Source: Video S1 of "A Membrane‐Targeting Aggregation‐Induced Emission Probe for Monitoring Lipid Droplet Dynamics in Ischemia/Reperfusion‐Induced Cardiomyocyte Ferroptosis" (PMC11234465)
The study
The authors made a fluorescent probe, TPABTBP, that stains lipid droplets (the cell's fat stores) and emits more strongly in nonpolar surroundings and when its internal rotation is restricted. They test it in cultured cells and use it to follow lipid droplets in heart muscle cell injury and ferroptosis, an iron-dependent form of cell death.

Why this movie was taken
It is part of the tests of the probe itself. Live HepG2 human liver cancer cells were incubated with 30 µM TPABTBP for 0.5 h, rinsed, and filmed on a Leica Stellaris STED confocal system in a live-cell workstation; no ferroptosis inducer is mentioned for this experiment. Red is TPABTBP. The grey background appears to be a transmitted-light image, which the paper does not state. Five Z positions were scanned; whether the movie shows one plane or a combination is not stated. Single panel, 55 frames; the printed clock runs from 0 to about 5 min 14 s, about 5.8 s per frame on average. Scale bar 5.2 µm.

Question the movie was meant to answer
Where does the probe signal lie on or in the lipid droplets of a living cell, and how do the stained droplets look over time?

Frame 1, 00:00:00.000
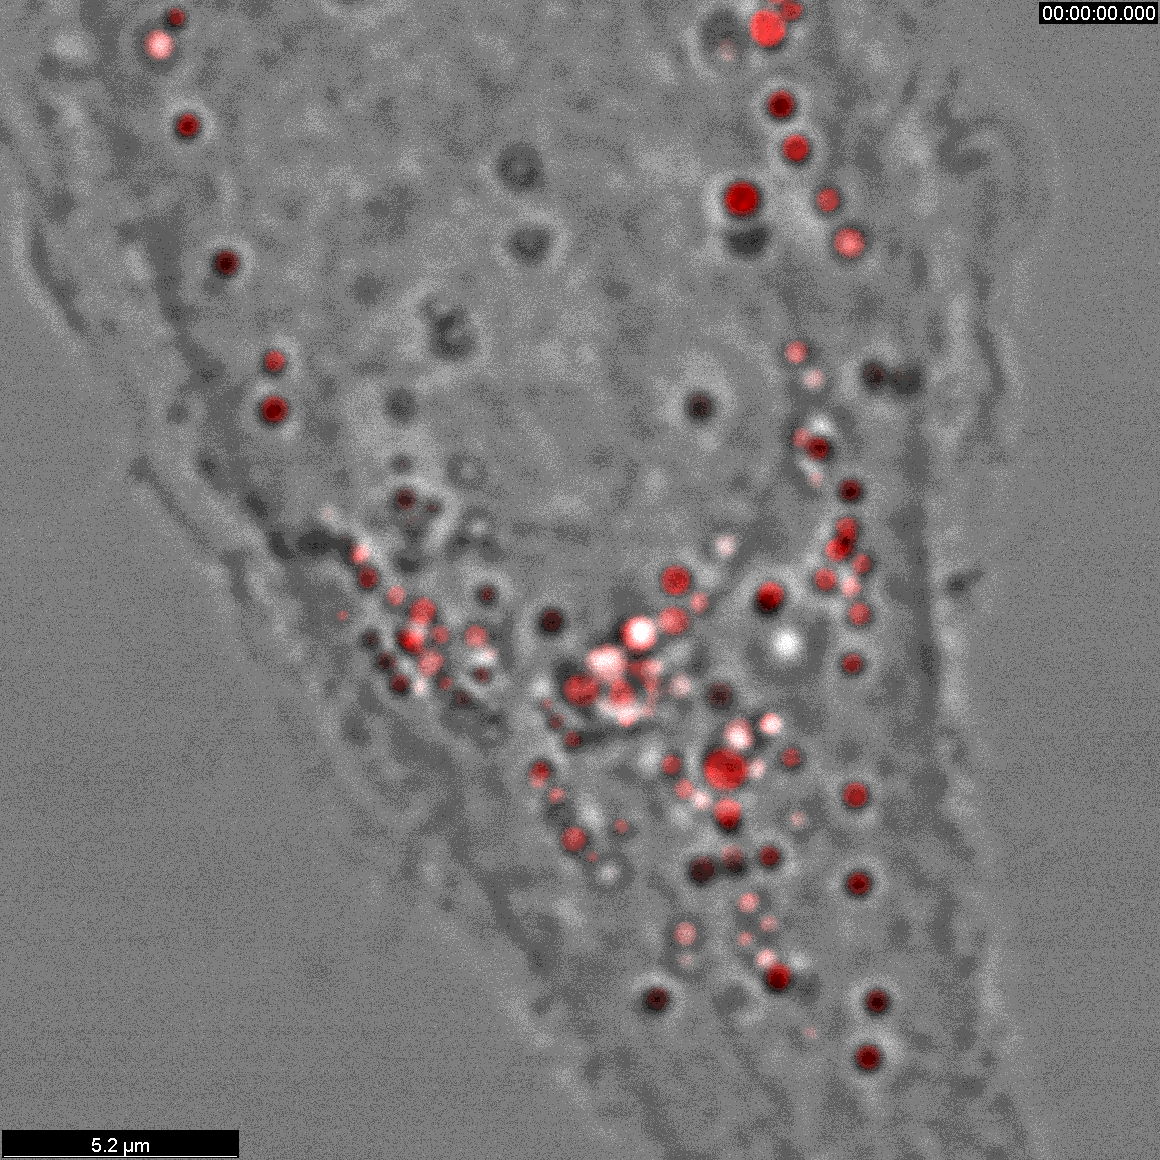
This HepG2 cell stores neutral fat in lipid droplets, each a core of triglyceride and cholesteryl esters enclosed by a single phospholipid layer carrying proteins such as perilipins. In liver cells generally, droplets form at the endoplasmic reticulum, grow by lipid synthesis or fusion, shrink by lipolysis or lipophagy, and travel along microtubules. TPABTBP should emit strongly where it enters that nonpolar core and its rotation is restricted; the movie tests where it settles and whether it can follow living droplets.

At the start, the cell already holds dozens of separate droplets, mostly about 0.4–0.9 µm across. They crowd beside a smoother, droplet-poor region, probably the nucleus, and line its flanks in the thin cytoplasm. TPABTBP fills most of them as discs rather than rims, favouring the core, although blur at this size could hide a surface layer; apparent rims on the brightest refractile droplets arise where the overlay saturates. In the central cluster, droplets touch or overlap, and a curved strand of signal may be packed small droplets or a stained membrane. The surrounding cytoplasm shows no signal, but the display seems cut off at low levels, so weak membrane staining could be hidden. Several dark round bodies have little or none; they may be droplets out of the fluorescence focus or other organelles. The refractile droplets' light or dark transmitted appearance probably reflects their depth. One frame cannot show movement or fusion.

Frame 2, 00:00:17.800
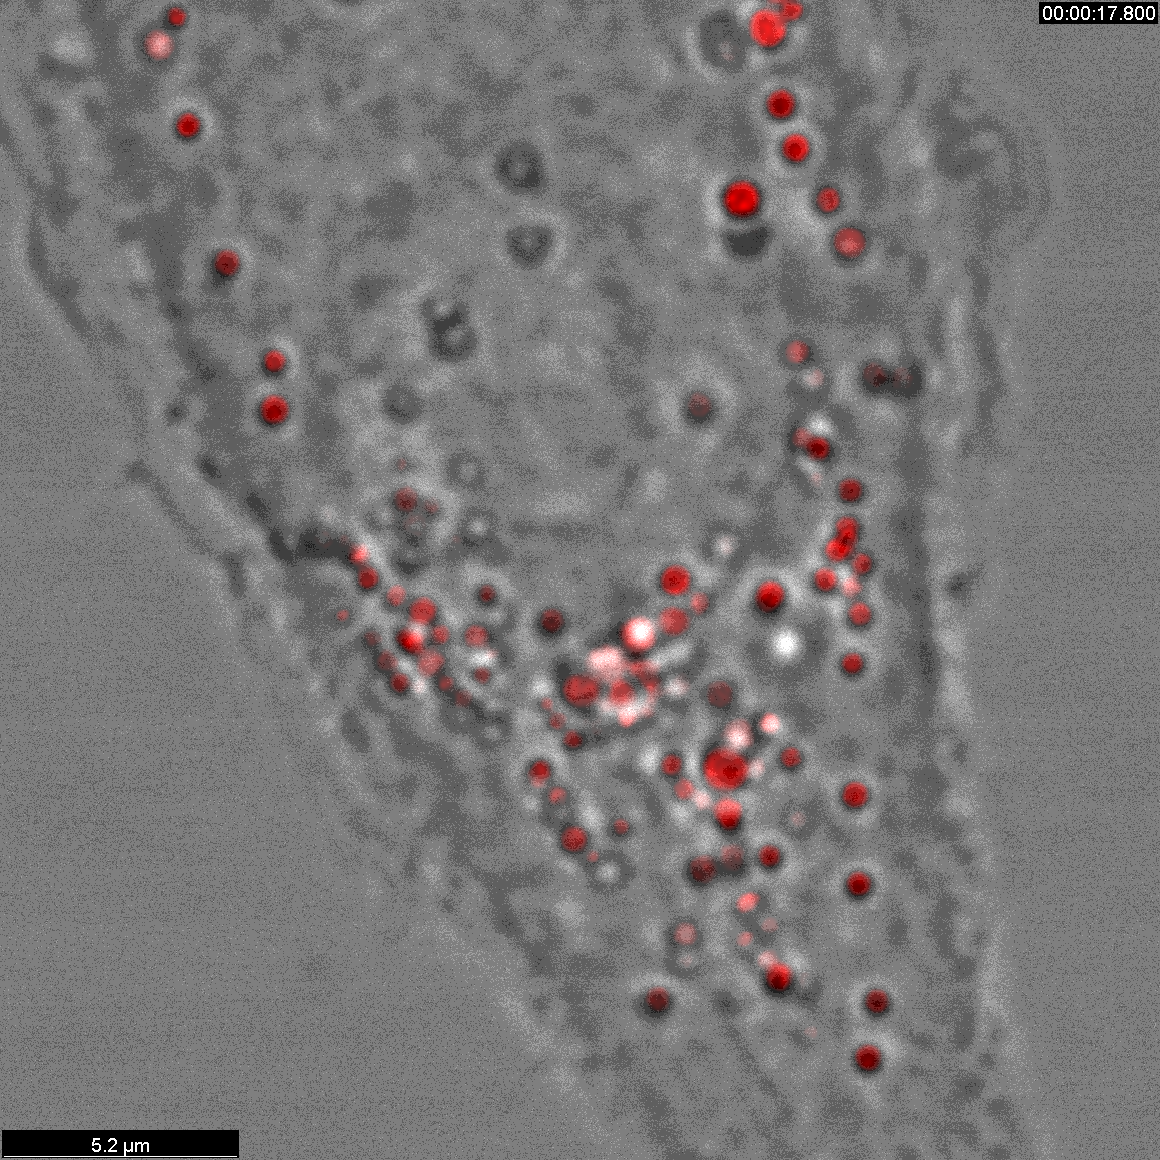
The droplets hold their places over this step, and nearly all can be matched one to one, mostly within about 0.05 µm. The printed stamps advance by 18 seconds, but the quoted average of 5.8 s per frame makes the real interval nearer 6 seconds. Motor-driven droplets in other cells could still move visibly in that time, so most here are probably held by the crowded cytoplasm, cytoskeleton or contacts with the endoplasmic reticulum. Touching droplets keep their separate outlines, with no clear fusion.

TPABTBP signal changes in opposite directions: several dark, weakly stained droplets brighten, including the isolated one beside the droplet-poor region, while some pale ones and part of the central strand dim. Their transmitted contrast also softens, so a small focus shift explains this better than lipid synthesis, lipolysis or a general rise in uptake, though continued probe loading of some droplets remains possible. This supports the earlier idea that some dark bodies are stained droplets out of focus. Ring-like bodies over the droplet-poor region still lack signal, so they may be other organelles or lie at another depth.

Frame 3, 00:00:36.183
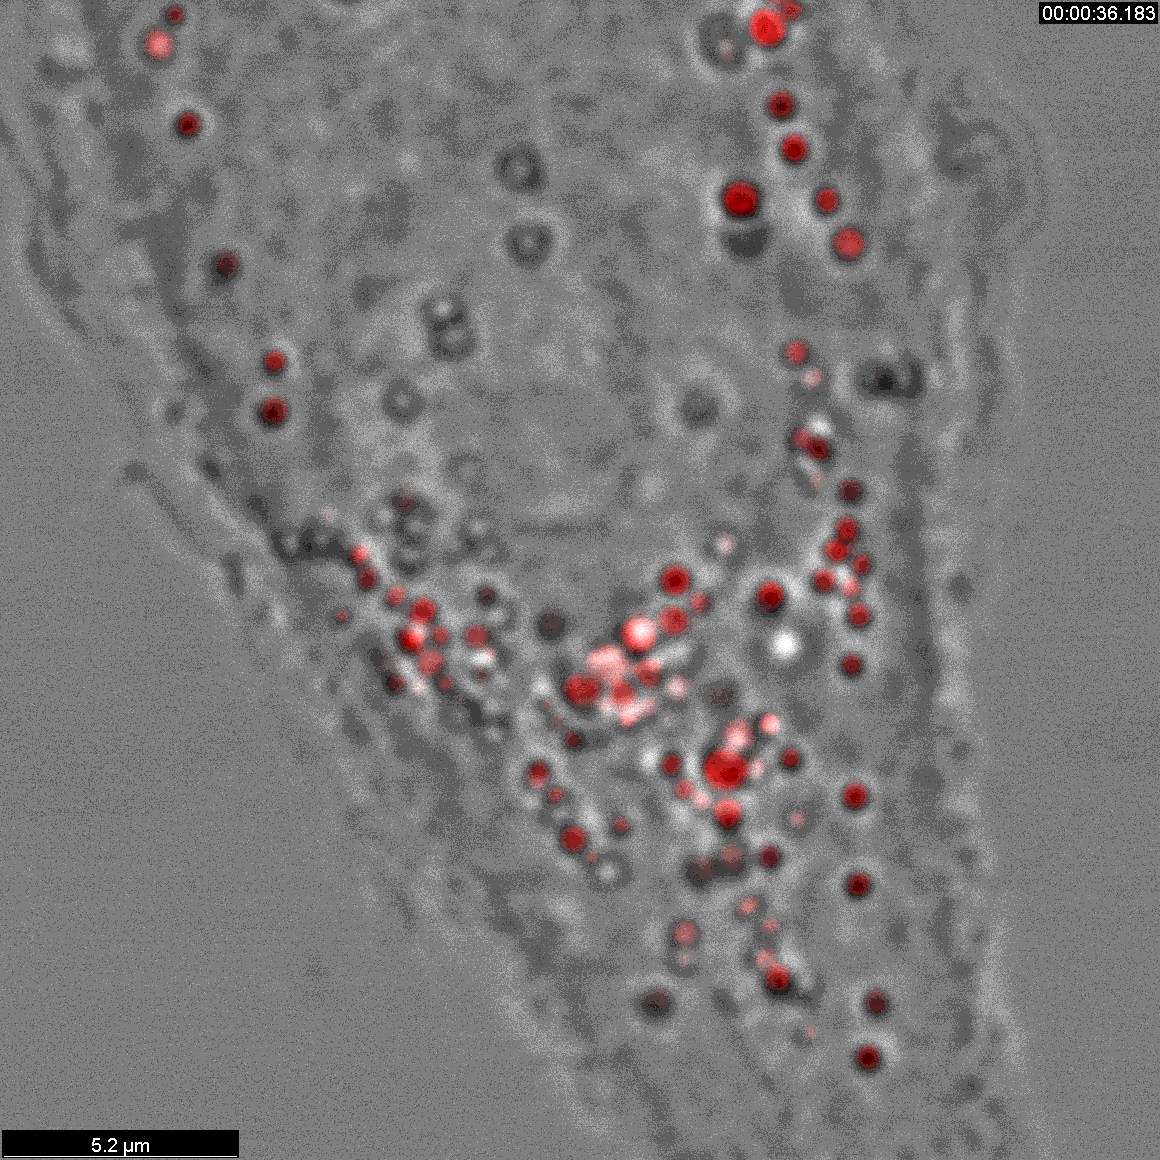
The droplets stay anchored, and the signal changes seen earlier largely reverse. TPABTBP nearly vanishes from the isolated droplet beside the droplet-poor region and from the pair near the cell margin, while several pale droplets keep or regain signal. Their bodies remain in place, so the fat was not consumed; lipolysis would not empty a droplet this quickly and leave its size unchanged. A small shift in focal depth explains this best, and weakens my earlier suggestion of continued probe loading.

As its signal goes, the isolated droplet takes on a more ring-like transmitted look, resembling the unlabelled bodies over the droplet-poor region. Those are therefore more likely to include droplets at another depth, though other organelles remain possible.

In the lower string of four small droplets, the third disappears while its neighbours stay visible. It may have begun merging with the droplet just below it or left the focal plane; no larger product is clear yet.

In the central cluster, part of the curved strand gathers into a separate round droplet, favouring packed small droplets over a stained membrane. A touching pair on the flank also separates more clearly, probably by slight jostling or the focus change, with no clear fusion.

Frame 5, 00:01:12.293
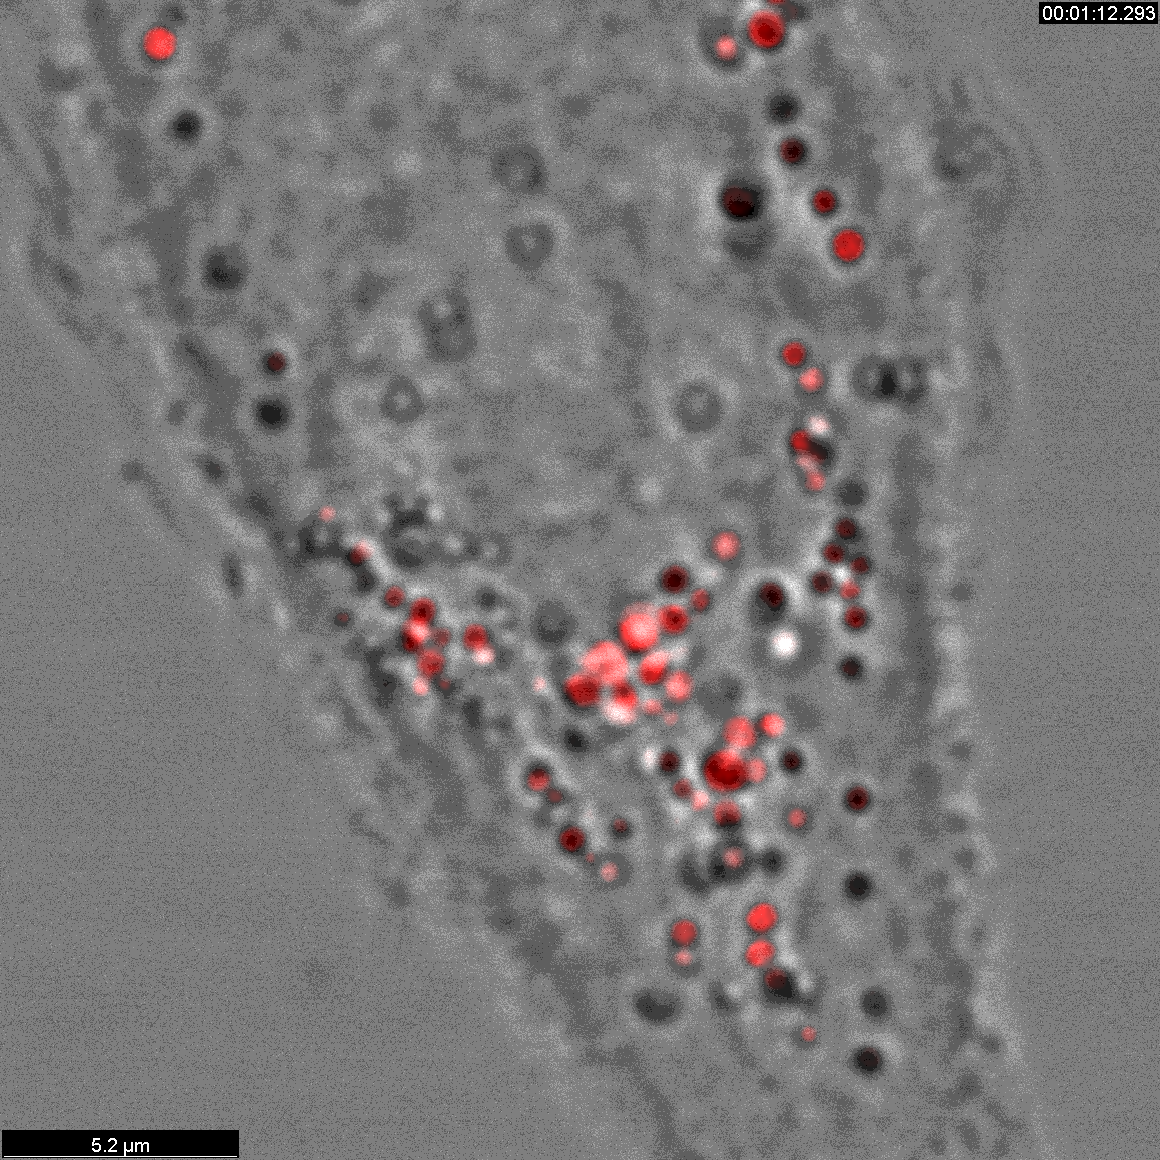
Droplets in the lower string coalesce two by two. The upper two, touching in the frame just before, give way to one round disc about 0.65 µm wide. The droplet below them, beside which a small partner vanished one step earlier, is now a similarly wide disc, so four small droplets have become two. In other cells, droplets coalesce when their phospholipid monolayers destabilise, or transfer lipid through slower protein-mediated fusion; loss of a pair between consecutive images, roughly 6 seconds apart, fits coalescence better. Focus also brings fuller cross-sections into view here, which exaggerates the growth, and stacking in depth cannot yet be excluded.

Elsewhere the droplets stay anchored, while TPABTBP fades from most dark ones along both flanks and grows from points to full discs in pale ones, including the one above the central cluster. These opposite trends rule out bleaching alone and support depth as the cause of the pale/dark difference. The central strand's remaining pieces look like round droplets, strengthening the packed-droplet reading. The ring-like bodies over the droplet-poor region remain unstained, so their identity stays open.

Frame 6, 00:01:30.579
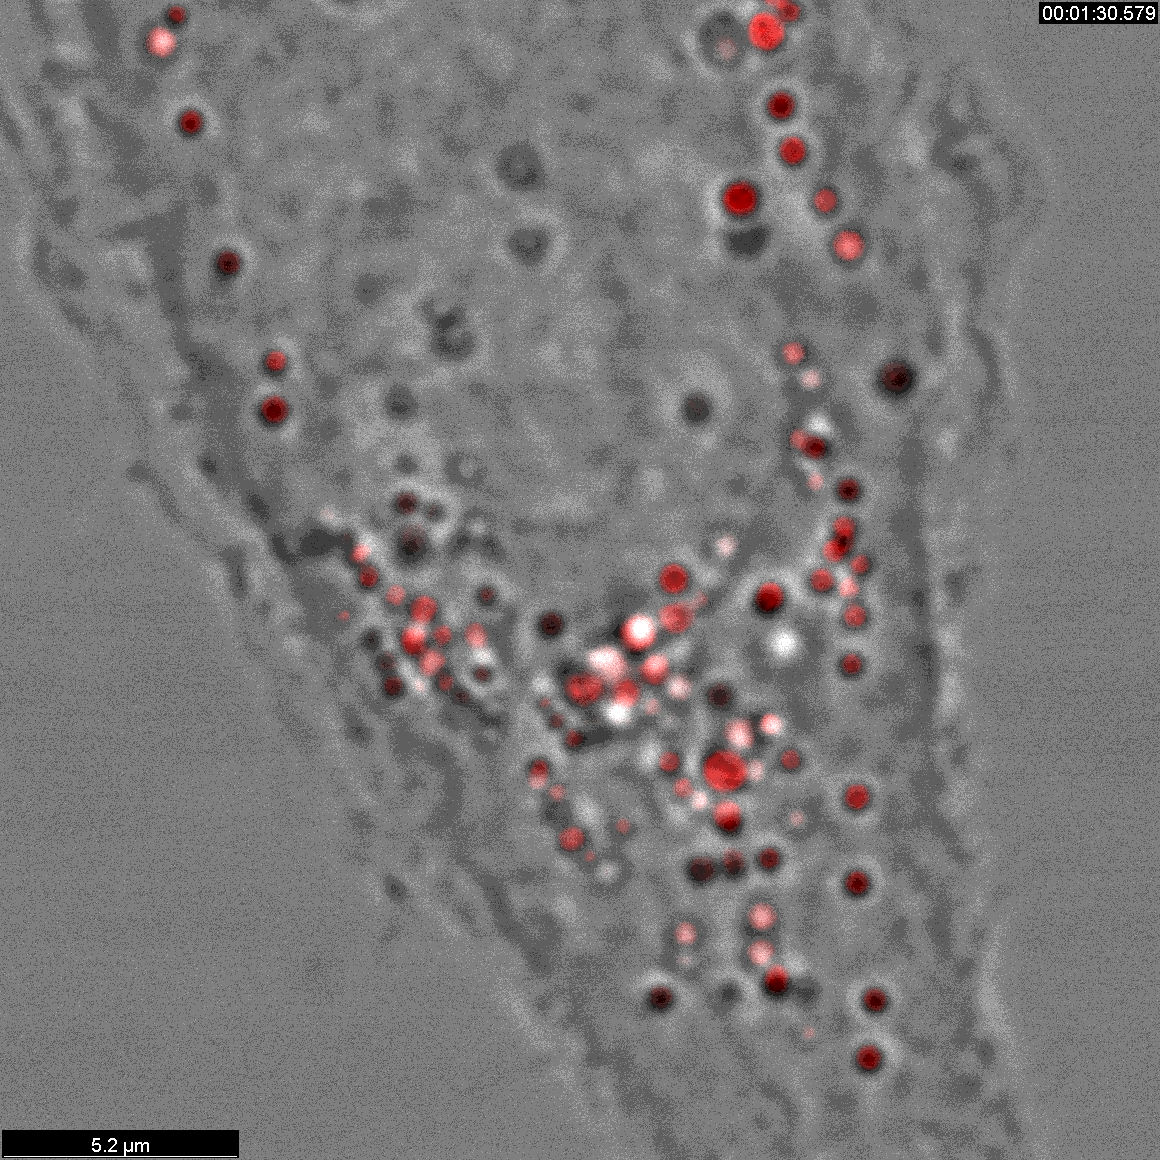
The movie returns to its opening depth, which allows a direct comparison of the fat stores about 30 seconds apart. TPABTBP returns to most dark droplets along both flanks, including the isolated one beside the droplet-poor region, while many pale central droplets lose signal. Most centres hold within about 0.15 µm. Opposite, reversible changes in fixed bodies argue for a shift in focal depth rather than lipid turnover or fresh probe uptake.

Three local changes do not reverse, so depth cannot explain them. The lower string keeps two discs about 0.6 µm wide where four small droplets stood at the start. At the cell margin, the pair of faintly stained droplets is replaced by one rounder, more strongly stained droplet between their former positions, with no intermediate seen; fusion is the best reading. In the central cluster the curved strand does not reappear, and a round droplet stands beside its place, so its small pieces have probably merged too.

Over the droplet-poor region, ring-like bodies become darker and more compact but stay essentially unstained, so they remain unproven as droplets. The large lower droplet shows signal across its full disc, supporting core staining.

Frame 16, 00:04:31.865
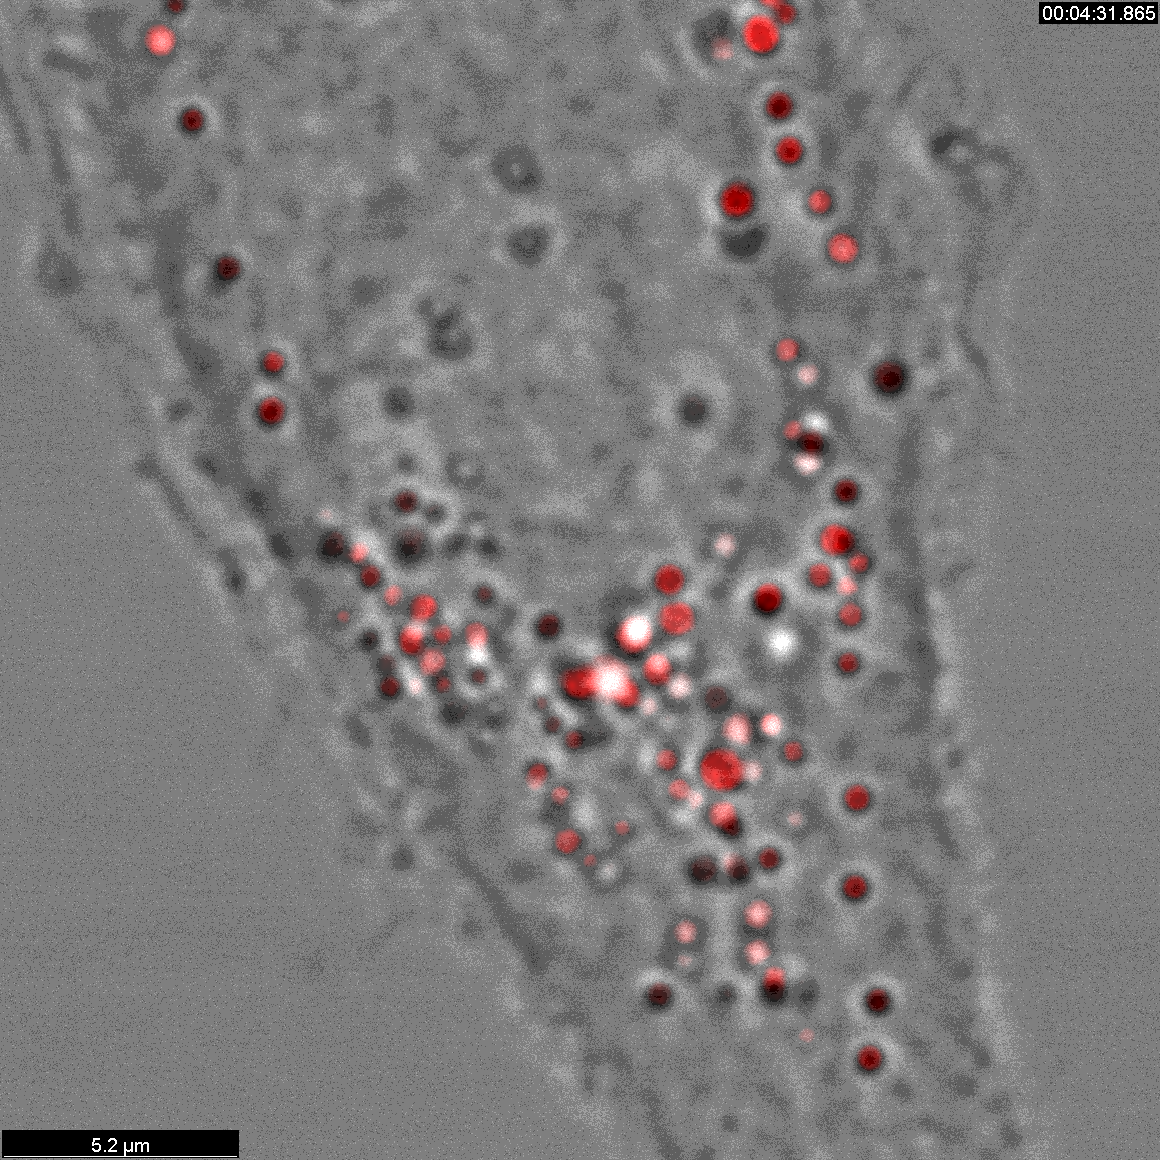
Most of the fat stores stay in place for another minute or so (ten frames), but touching droplets keep merging. At a matching focal depth, most discs keep their position within about 0.15 µm and much the same TPABTBP brightness, so lipolysis, fresh loading and bleaching are all too small to see in them. The recurring brightening and fading now fits the five Z positions being shown in turn.

In the central cluster, a pale droplet and a bright one below it give way within a few frames to one bright mass midway between them. It stays single through two further depth cycles, so coalescence is likelier than stacking; a separate stained droplet is still pressed against its lower side.

On the flank near the cell margin, two touching droplets of about 0.55 µm stay distinct through two cycles and in the frame just before this one; now a single disc about 0.7 µm wide replaces them, the size expected if their volumes combine. Higher on that flank, a pale droplet and its small stained neighbour also become one.

The ring-like bodies over the droplet-poor region remain unstained at every depth, weakening the case that they are droplets.

